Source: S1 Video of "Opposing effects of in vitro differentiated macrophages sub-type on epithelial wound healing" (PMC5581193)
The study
The authors grow primary human small airway epithelial cells (SAECs, one normal donor) on collagen-coated transwell membranes at an air-liquid interface for over 4 weeks, until they form a differentiated epithelium with mucus and beating cilia. They injure it with a pipette tip and study repair, alone and with added human macrophages.

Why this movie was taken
It is part of the basic description of the scratch model. The printed label reads "SAEC scratch 200µL tip"; no macrophages are mentioned for this movie. One field, in grey phase contrast, from a Cell-IQ live imager at 37°C; each picture is stitched from tiles, so tile borders may show. The methods say cells were labelled with CFSE after injury, with a fluorescent image every fourth cycle, but the frames shown look like phase contrast only. The scratch runs roughly top to bottom. Printed clock: 0 h to about 71 h, 345 frames, about 12 min apart on average. Scale bar 200 pixels; size in µm not given.

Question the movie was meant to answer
How do the cells along the wound edges behave over about three days after a scratch?

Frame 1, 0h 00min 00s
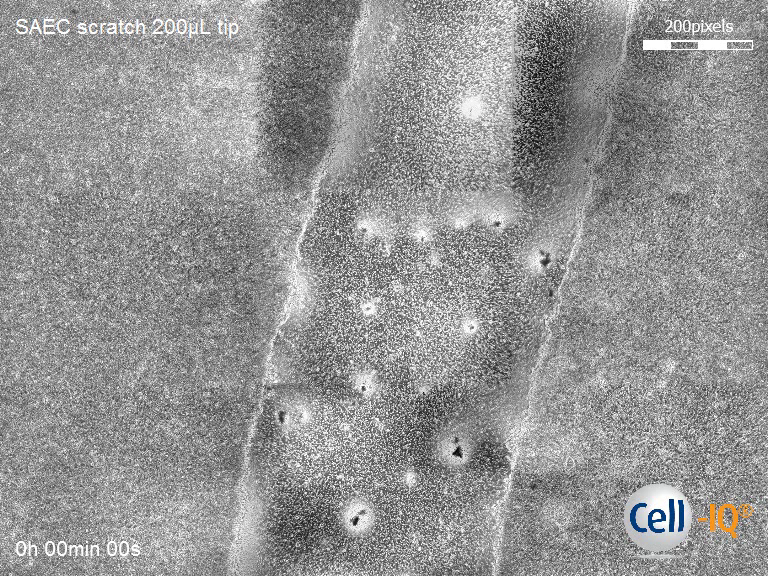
The small airway epithelium is a barrier of ciliated, secretory and basal cells on a collagen-coated membrane. In such epithelia, tight and adherens junctions join neighbouring cells, secretory cells supply mucus that the cilia move, and basal cells anchor the sheet and act as progenitors. Here the tip has broken that barrier, and the experiment asks how the margins respond without added macrophages. In other epithelia, loss of neighbours frees edge cells to flatten, extend actin-driven lamellipodia and pull followers through their junctions, with proliferation contributing later; a contracting actomyosin cable can also close smaller gaps.

At time zero the tissue is freshly wounded and repair has not visibly begun. Two dense sheets, too tightly packed to resolve single cells, end abruptly at fairly smooth, phase-bright margins, where the cut epithelium is probably thickened or slightly rolled back. No protrusions or leader cells project from them. The floor between them has a coarser, uniform speckle, most likely the bare porous membrane, so the cells appear to have been removed cleanly across the gap. The few dark, haloed bodies there are probably detached or dead cell clumps left by the scrape, though live remnants cannot be excluded.

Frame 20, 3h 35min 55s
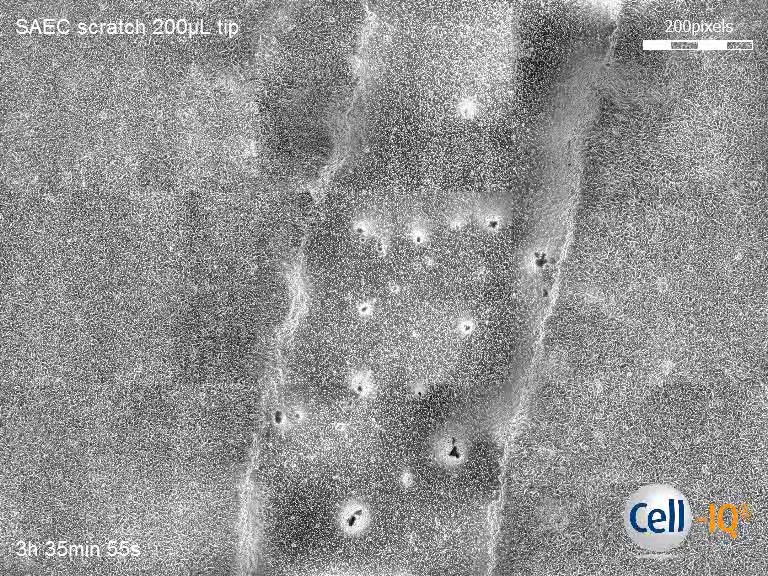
The epithelium begins to repair within these first hours, slowly and unevenly, as its margins change from passive cut edges into remodelling ones. Once stage drift, which runs against the left sheet's movement, is allowed for, the left margin has advanced along most of its length by roughly 3 to 5% of the gap width, and the upper right margin by a similar amount. The middle and lower right margin has not moved. The fine, continuous bright line breaks up, most clearly on the left, into a broader, textured and scalloped border. Edge cells there are probably relaxing the rolled lip, flattening and reorganising actin and adhesions as they gain a free side. In other epithelia, injury signals such as calcium, ATP and EGFR ligands start this within minutes to hours, before proliferation could contribute.

The smooth strip in front of the right margin still shows the fixed speckle of the floor, so it is bare substrate seen through a blur rather than thin spreading cells. No distinct leader cells appear. The dark bodies keep their places without spreading, supporting adherent debris over live remnants.

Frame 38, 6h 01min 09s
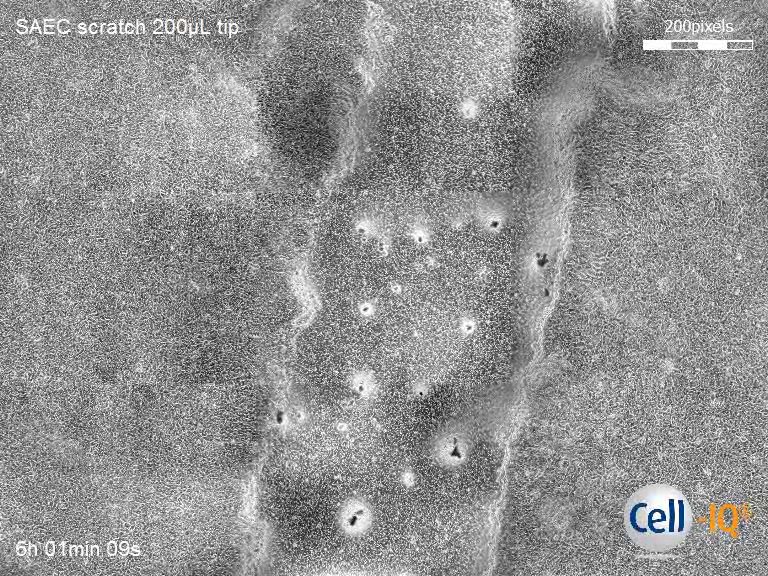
Both sheets continue their early, uneven migration into the gap, the left along nearly its whole margin and the right so far only in its upper part. Against debris that stays in place, the middle left margin pushes its rounded bulge inward, the notch above it loses its sharp corner and fills, and the upper right margin also steps inward. The lower right margin remains still. The movement is gradual and the advancing border stays continuous, with no cells seen breaking away. This fits a cohesive sheet whose junctions hold while edge cells spread and grip the collagen, probably with lamellipodia too fine to resolve here.

Faint arched ripples now appear behind parts of both margins, most clearly at the upper left. They may mean that edge traction is stretching or realigning follower rows, although relaxation of the rolled lip could contribute. The deepening dark patch there could be a change in tissue height or only phase shading. Known cell-cycle times make proliferation an unlikely driver at six hours. The smooth strip ahead of the right margin still carries the floor's speckle, so no cells have yet spread across it.

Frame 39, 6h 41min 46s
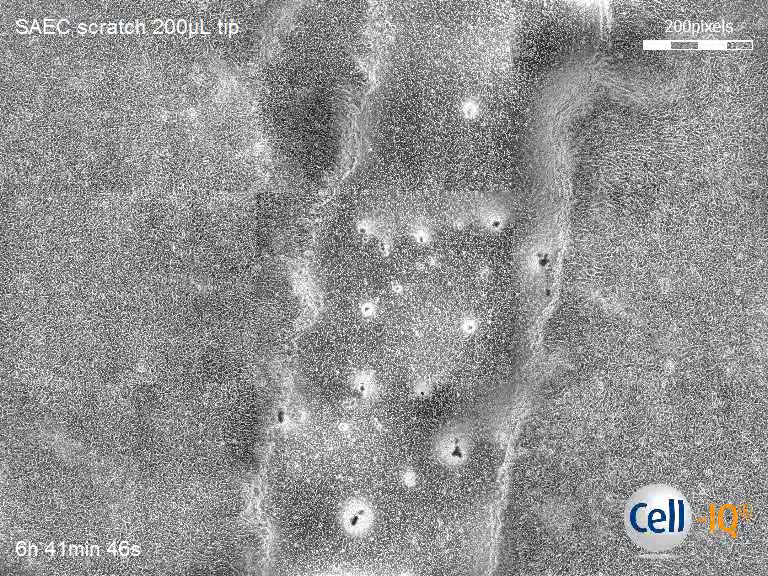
The epithelium continues its early, uneven migration, with no change of mode in these 40 minutes. The upper right margin gains the most, stepping inward by about 2% of the gap width. The left margin creeps forward by less than half as much, at its middle bulge and near its lower end alike, and the lower right margin stays still. The stage shifts between these two pictures in the direction of the left sheet's advance, so the left edge appears to gain more, and the right edge less, than they do. Cells along one edge therefore differ in how far they have progressed, perhaps because rolled lip, local injury or adhesion varies.

Behind the upper right corner, the curved texture reaches more clearly back into the sheet. Follower cells may be aligning or stretching under edge tension, as in other migrating epithelia, but unfolding tissue could look similar. No cells break away, so cohesive movement remains the best reading. Lamellipodia are still unresolved.

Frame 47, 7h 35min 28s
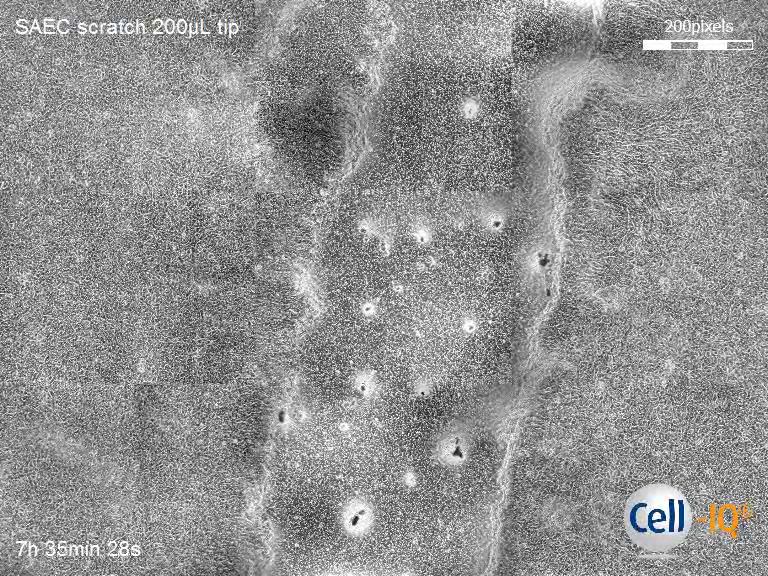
The upper right margin speeds up, and its advance now appears to involve the sheet far behind the edge. Above the dark body, the border moves into the gap by about 3 to 4% of its width while the debris stays put, and the sharp upper corner becomes more rounded. Behind it, the sheet's texture coarsens into arched streaks running roughly toward the wound, many rows deep, and a pale streak deeper in the tissue bends into a hook.

This coordinated deformation strengthens the idea that cells remain mechanically coupled: edge cells probably pull, and junctions pass the tension back so that followers stretch, align or wrinkle along it. Followers crawling actively, or a rolled lip relaxing, could add to it. Most of the change falls in a 35-minute recording gap, so it need not be a burst.

The left margin also creeps inward, more slowly, and the lower right margin does not move, so progress remains patchy. No cells break away.

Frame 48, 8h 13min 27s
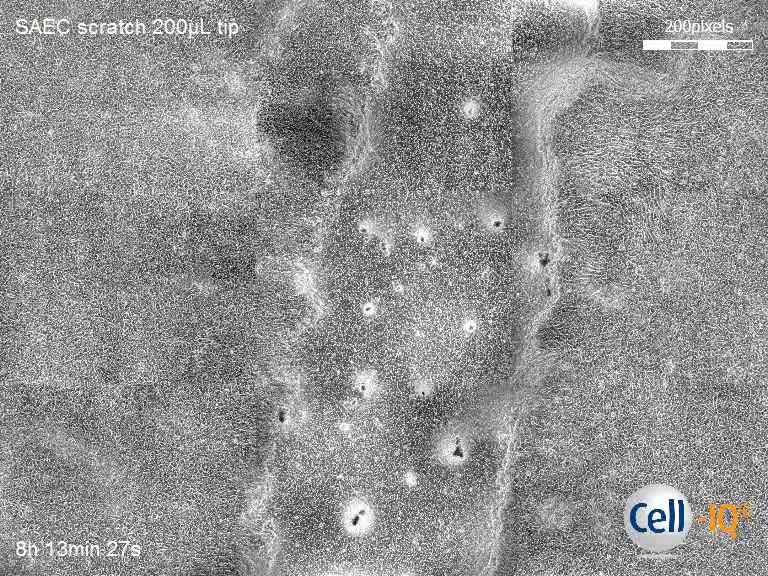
The upper right sheet is still migrating cohesively, and more of the tissue behind it is joining in. Above the dark body at the edge, the border again moves into the gap while the debris stays put, whereas beside and just below that body it hardly moves. Neighbouring stretches of one edge therefore still differ. Debris or a local adhesion difference could be holding this one back, but that is a guess.

Behind the advancing stretch, the streaks become sharper, run more nearly at right angles to the margin, and now appear farther down, level with the dark body and below it. The persistence and spread of this pattern favour followers being stretched or aligned by tension passed through their junctions, with active follower crawling a likely contributor. Wrinkling or unfolding of the sheet remains possible because single cells are unresolved.

The pale band around the upper corner broadens, perhaps as the tissue changes thickness. The left and lower right margins barely change, and no cells break away.

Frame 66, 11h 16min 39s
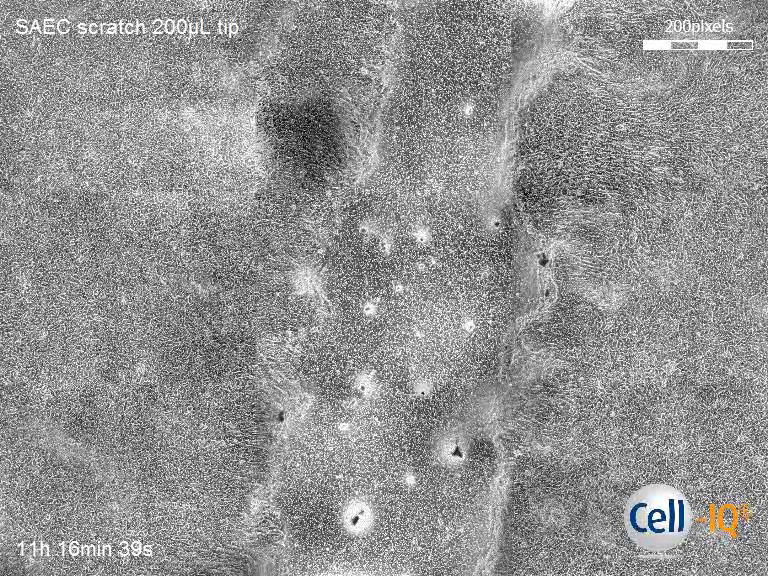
The upper right epithelium is now in steady collective migration, and with help from the left margin opposite it narrows the gap there by roughly a quarter in three hours. Its border advances as one lobe, rounding off the old corner and reaching a debris speck that had lain out on the bare floor. The upper left margin moves about a third as far to meet it. No cells break away. Just below the lobe, the right edge stays almost fixed at the dark body, so a concave notch forms there. This strengthens the idea of local pinning by debris or altered adhesion, though damaged edge cells could also lag.

Behind the lobe, the arched streaks extend and bend around the notch, as expected if junctions carry tension from moving to stalled regions. The darker tissue there may be thinning as it stretches, although phase shading could contribute.

The lower left edge also progresses, with streaks fanning toward the gap. The smooth strip ahead of the upper right margin travels with it, so a tall lip probably blurs the bare floor just in front.

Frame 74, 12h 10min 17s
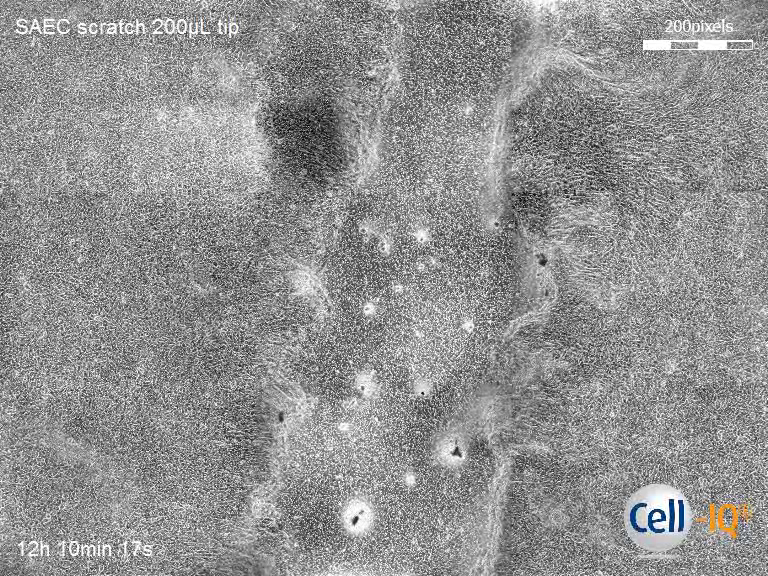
The right epithelium is now advancing on both sides of its stalled stretch, so collective migration is spreading along this edge. Above the dark body, the lobe pushes a little farther and its border draws level with the debris speck on the floor. Below it, a second broad front moves into the gap and gains fine streaks pointing toward the wound. Cells beside the dark bodies barely move, leaving a deeper pocket with a curved, continuous rim. This favours a local hold on the edge, by debris, damaged cells or altered collagen, over a general delay in the lower sheet.

The streaks fan around the pocket, and a pale band curves farther back from the upper corner. Moving cells probably pull followers through intact junctions, loading tissue around the stall, though active follower crawling or wrinkling could contribute. No contractile closure of the pocket is evident.

Most of the change falls within a 35-minute recording gap, so it need not be abrupt. The left margin changes little, and no cells break away.

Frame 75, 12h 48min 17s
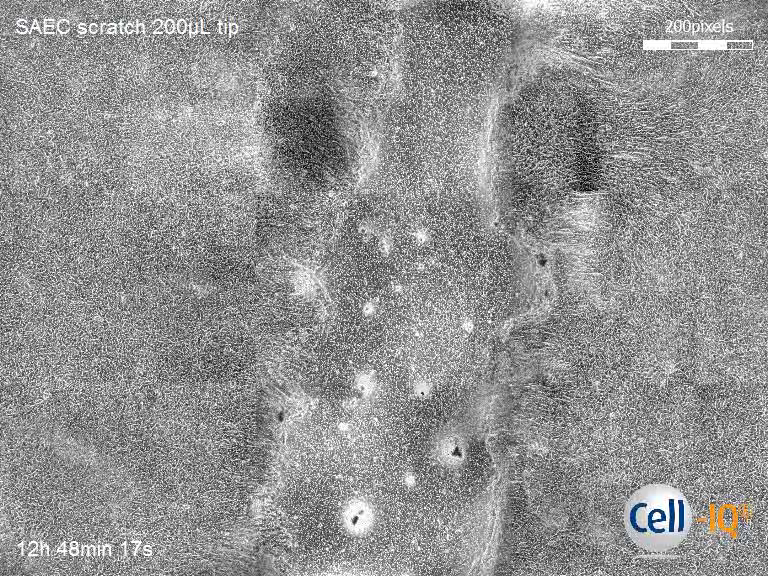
The upper right epithelium keeps migrating as one cohesive lobe. Over 38 minutes its middle bulges farther into the gap, past a debris speck that stays in place, while the border beside the speck hardly moves. The pocket around the dark bodies also persists with almost the same rim. This supports a local hold on the edge, and cells have not visibly bridged or purse-stringed the pocket closed.

Behind the lobe, the arched streaks straighten, lie more nearly at right angles to the margin and reach deeper into the sheet. Follower rows are probably being drawn toward the wound by tension passed through junctions, with their own crawling contributing. Tissue wrinkling could look similar, since single cells are unresolved.

The dark patch behind the lobe stops sharply at tile borders, so my earlier suggestion of thinning tissue is poorly supported; it is largely phase shading.

The lower right edge progresses only slightly, the left margin barely changes, and no cells break away.

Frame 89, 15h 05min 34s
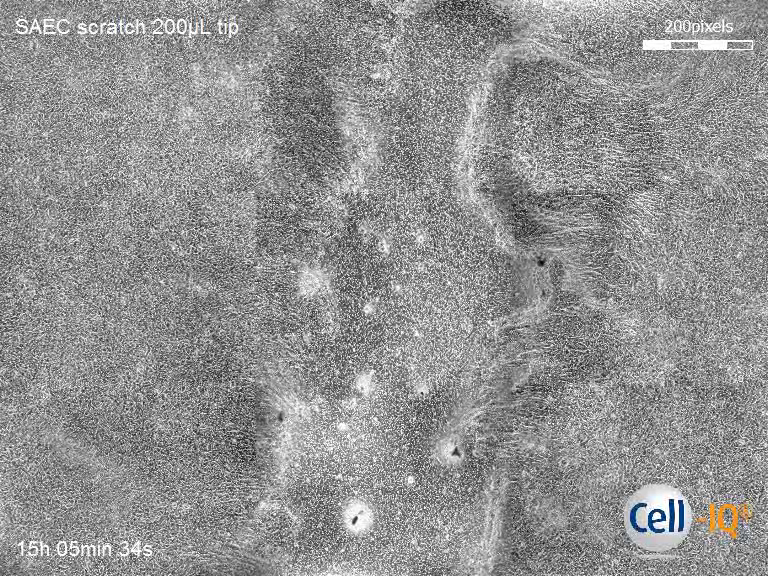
The lower right epithelium now joins the migration in earnest, sending a streaked tongue of cells obliquely into the gap. It reaches the triangular dark body, which has stayed put, so the tissue has come to it. The edge just below barely moves. Strong local traction, with followers pulled or crawling behind, probably drives this tongue, but no single leader cells can be resolved to confirm it.

The upper right lobe advances steadily, narrowing its part of the gap by about a fifth in 2.3 hours. Its lower flank straightens into a slope down to the dark body at the pocket, as expected of a coupled sheet stretched between moving and held cells. The pocket persists without purse-string closure, flanked by moving tissue, which further supports a local hold.

The upper left margin has almost stopped, but its lower part keeps creeping in. Closure is therefore led from different sides at different heights: by the right sheet above, and by the left sheet at the lowest part of the wound, where the right edge has hardly left its starting line. Injury, collagen or adhesion may differ along the margins. No cells are seen breaking away.

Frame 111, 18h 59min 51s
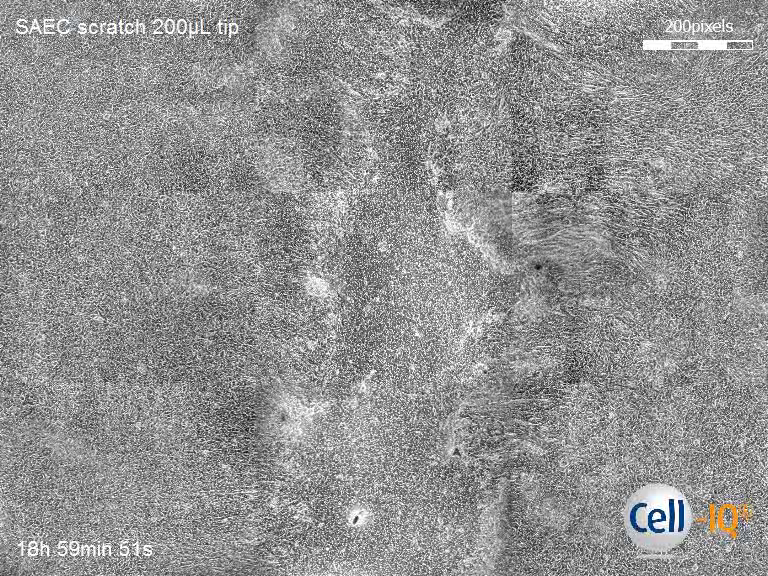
The right epithelium keeps migrating cohesively on both sides of its stalled stretch. Over 3.9 hours the upper lobe moves steadily, narrowing the gap beside it by a third to almost a half, while its margin turns from a smooth bright band into a thin, ragged one. Edge cells are probably flattening as the thickened lip is used up. Tissue at the far edge of the field behind the lobe also moves toward the wound, at more than half the front's speed, so followers are travelling with the edge and not only being stretched by it.

Below the pocket, the oblique tongue widens into a broad front, with streaks now nearly at right angles to the gap. The pocket itself still holds: its sloping upper rim persists, bare floor can still be followed into it, and the dark body has only just begun to shift. Streaks arch around this spot, as expected if follower cells are drawn past a persistent local hold, and no tightening ring suggests purse-string closure.

The upper left margin barely moves, but the lower left margin advances by about 4 to 5% of the original gap, while the lowest right edge hardly moves. Each sheet therefore leads at a different height, and no cells are seen breaking away.

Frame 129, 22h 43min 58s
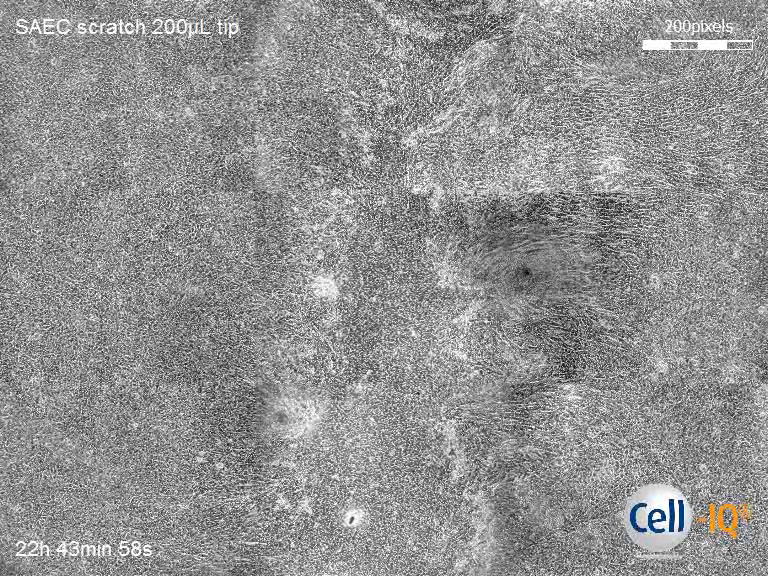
The right epithelium is now absorbing its stalled pocket, and its separate fronts are joining into one. The pocket's sloping border persists until about 20 h, then straightens gradually across the opening, leaving the dark body well behind the front. Streaks now arch around both sides of this body, which itself shifts toward the gap and down the wound while loose debris stays put. The local hold is probably yielding as neighbouring cells pull through their junctions and followers crawl around it. Pale tissue filling in from the flanks fits crawling better than purse-string closure.

The upper lobe has almost reached the left margin, leaving at most a thin slit of floor. A pale oblique ridge appears behind it, with streaked tissue on both sides. It may mark converging or compressed tissue; a completed seam cannot be confirmed.

In the lower wound the left sheet leads. Its margin moves inward by about 8 to 10% of the original gap in under four hours, roughly twice as far as the lower right front. Closure is therefore right-led above and left-led below, with no cells seen breaking away.

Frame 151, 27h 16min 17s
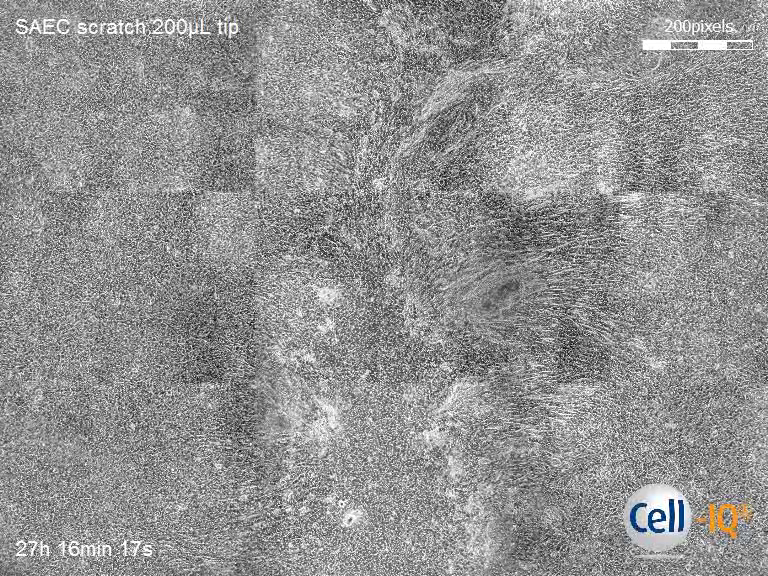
The epithelium closes the upper wound as its two sheets come into contact, with the remaining gap narrowing from the top down. The last floor between the upper sheets disappears by about 24 h, and by 27 h the right front has advanced past mid-height with no bare floor traceable above it. Behind the meeting zone, the oblique ridge persists at first. From about 25.8 h, curved streaks running partly along the wound become evident, and the ridge later opens into a lens-shaped fold. Cells meeting opposition are probably being deflected and compressed while followers keep pushing or crawling; tissue deep in the upper right sheet is still moving steadily toward the wound. New junctions are likely but cannot be seen.

The formerly stalled dark body now moves toward and down the gap, while loose debris stays put, and becomes drawn out obliquely among converging streaks. The local hold has therefore yielded, and the surrounding tissue is carrying and deforming this body.

The left sheet continues to lead in the lower wound, where pale material at its margin spreads inward by about a tenth of the original gap, and streaks appear near the upper meeting zone. The lowest right edge still lags, leaving the lower wound open.

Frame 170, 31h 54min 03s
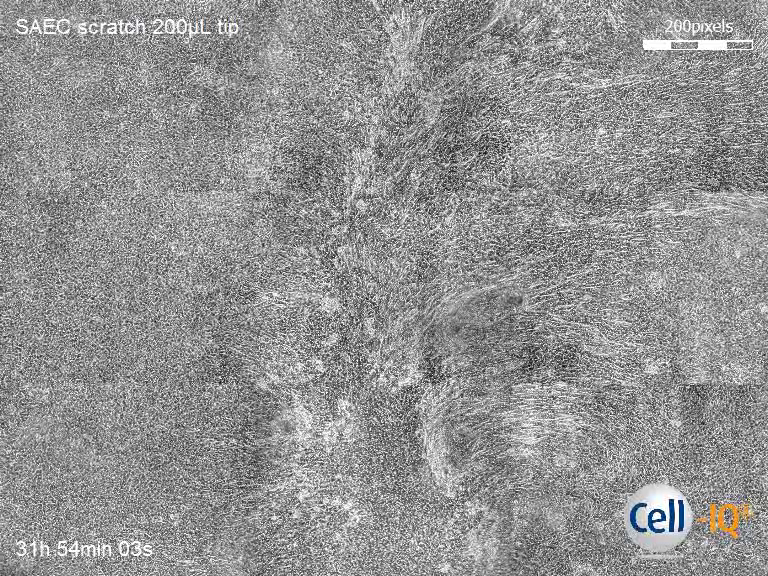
The epithelium is extending its meeting zone downward, leaving a narrowing lower wound. The right front pushes farther in at mid-height, while streaks on the left now point across the gap, so the left sheet is probably pulling its followers too. Where the sheets meet above, the lens-shaped fold collapses gradually into streaks that converge obliquely on the seam. Compressed cells have probably spread or rearranged as the seam shifts slightly left; new junctions still cannot be seen.

The right sheet does not stop after contact. Its deep upper tissue moves toward the wound at least as fast as at any time so far, and nearer the seam the flow turns, so that cells there move down the wound as fast as across it. Cells are probably being steered from the closed region above toward the free space below, with followers crawling or drawn along many rows back.

The carried dark body separates into two spots. The one nearer the gap moves onward while the other lags, roughly doubling their spacing, so tissue between them is probably stretching. Below, the right edge gains only modestly, and pale tissue from the left spreads around the loose bright body. No cells are seen breaking away.

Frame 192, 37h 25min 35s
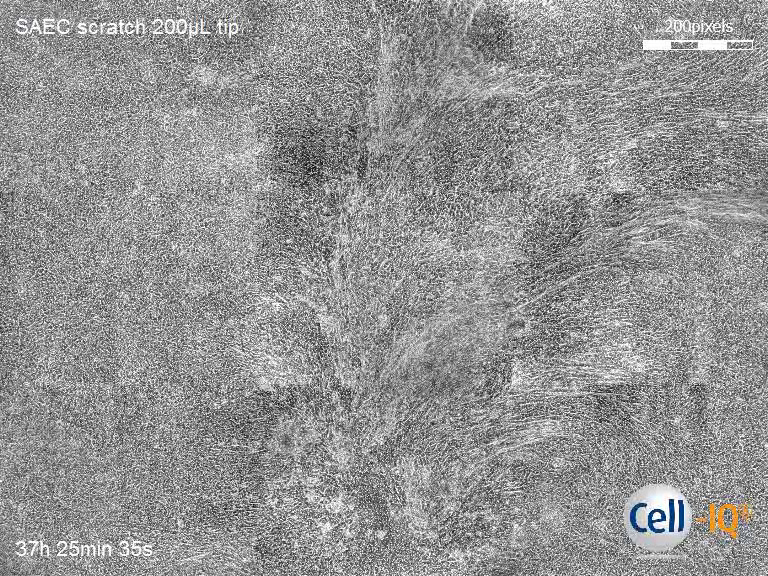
The epithelium is extending closure downward, and its migration is turning partly along the wound as opposing cells block the direct route. At lower mid-height, floor that was still open is now crossed by oblique streaks from the right sheet reaching the left side. Below, the remaining strip has shrunk to a small remnant, with its floor pattern only just traceable. The right sheet's bright, upright lip is progressively replaced by this streaked tissue from above, leaving only a lower remnant, so the lagging edge is probably being stretched and recruited by its neighbours.

Streaks on both sides now slant down toward the seam in a V, and the centre of the right sheet streams obliquely, slightly more down the wound than across it. The rear dark body moves steadily the same way, while the deep left sheet stays still. Cells are probably steered by contact with the opposing sheet above and free space below, while junctions transmit the pull to followers. The body's front part fades among the streaks and can no longer be followed.

Higher up, the seam persists and shifts slightly left at mid-height, suggesting the right sheet still pushes harder. Proliferation could contribute by now, but no divisions can be resolved.

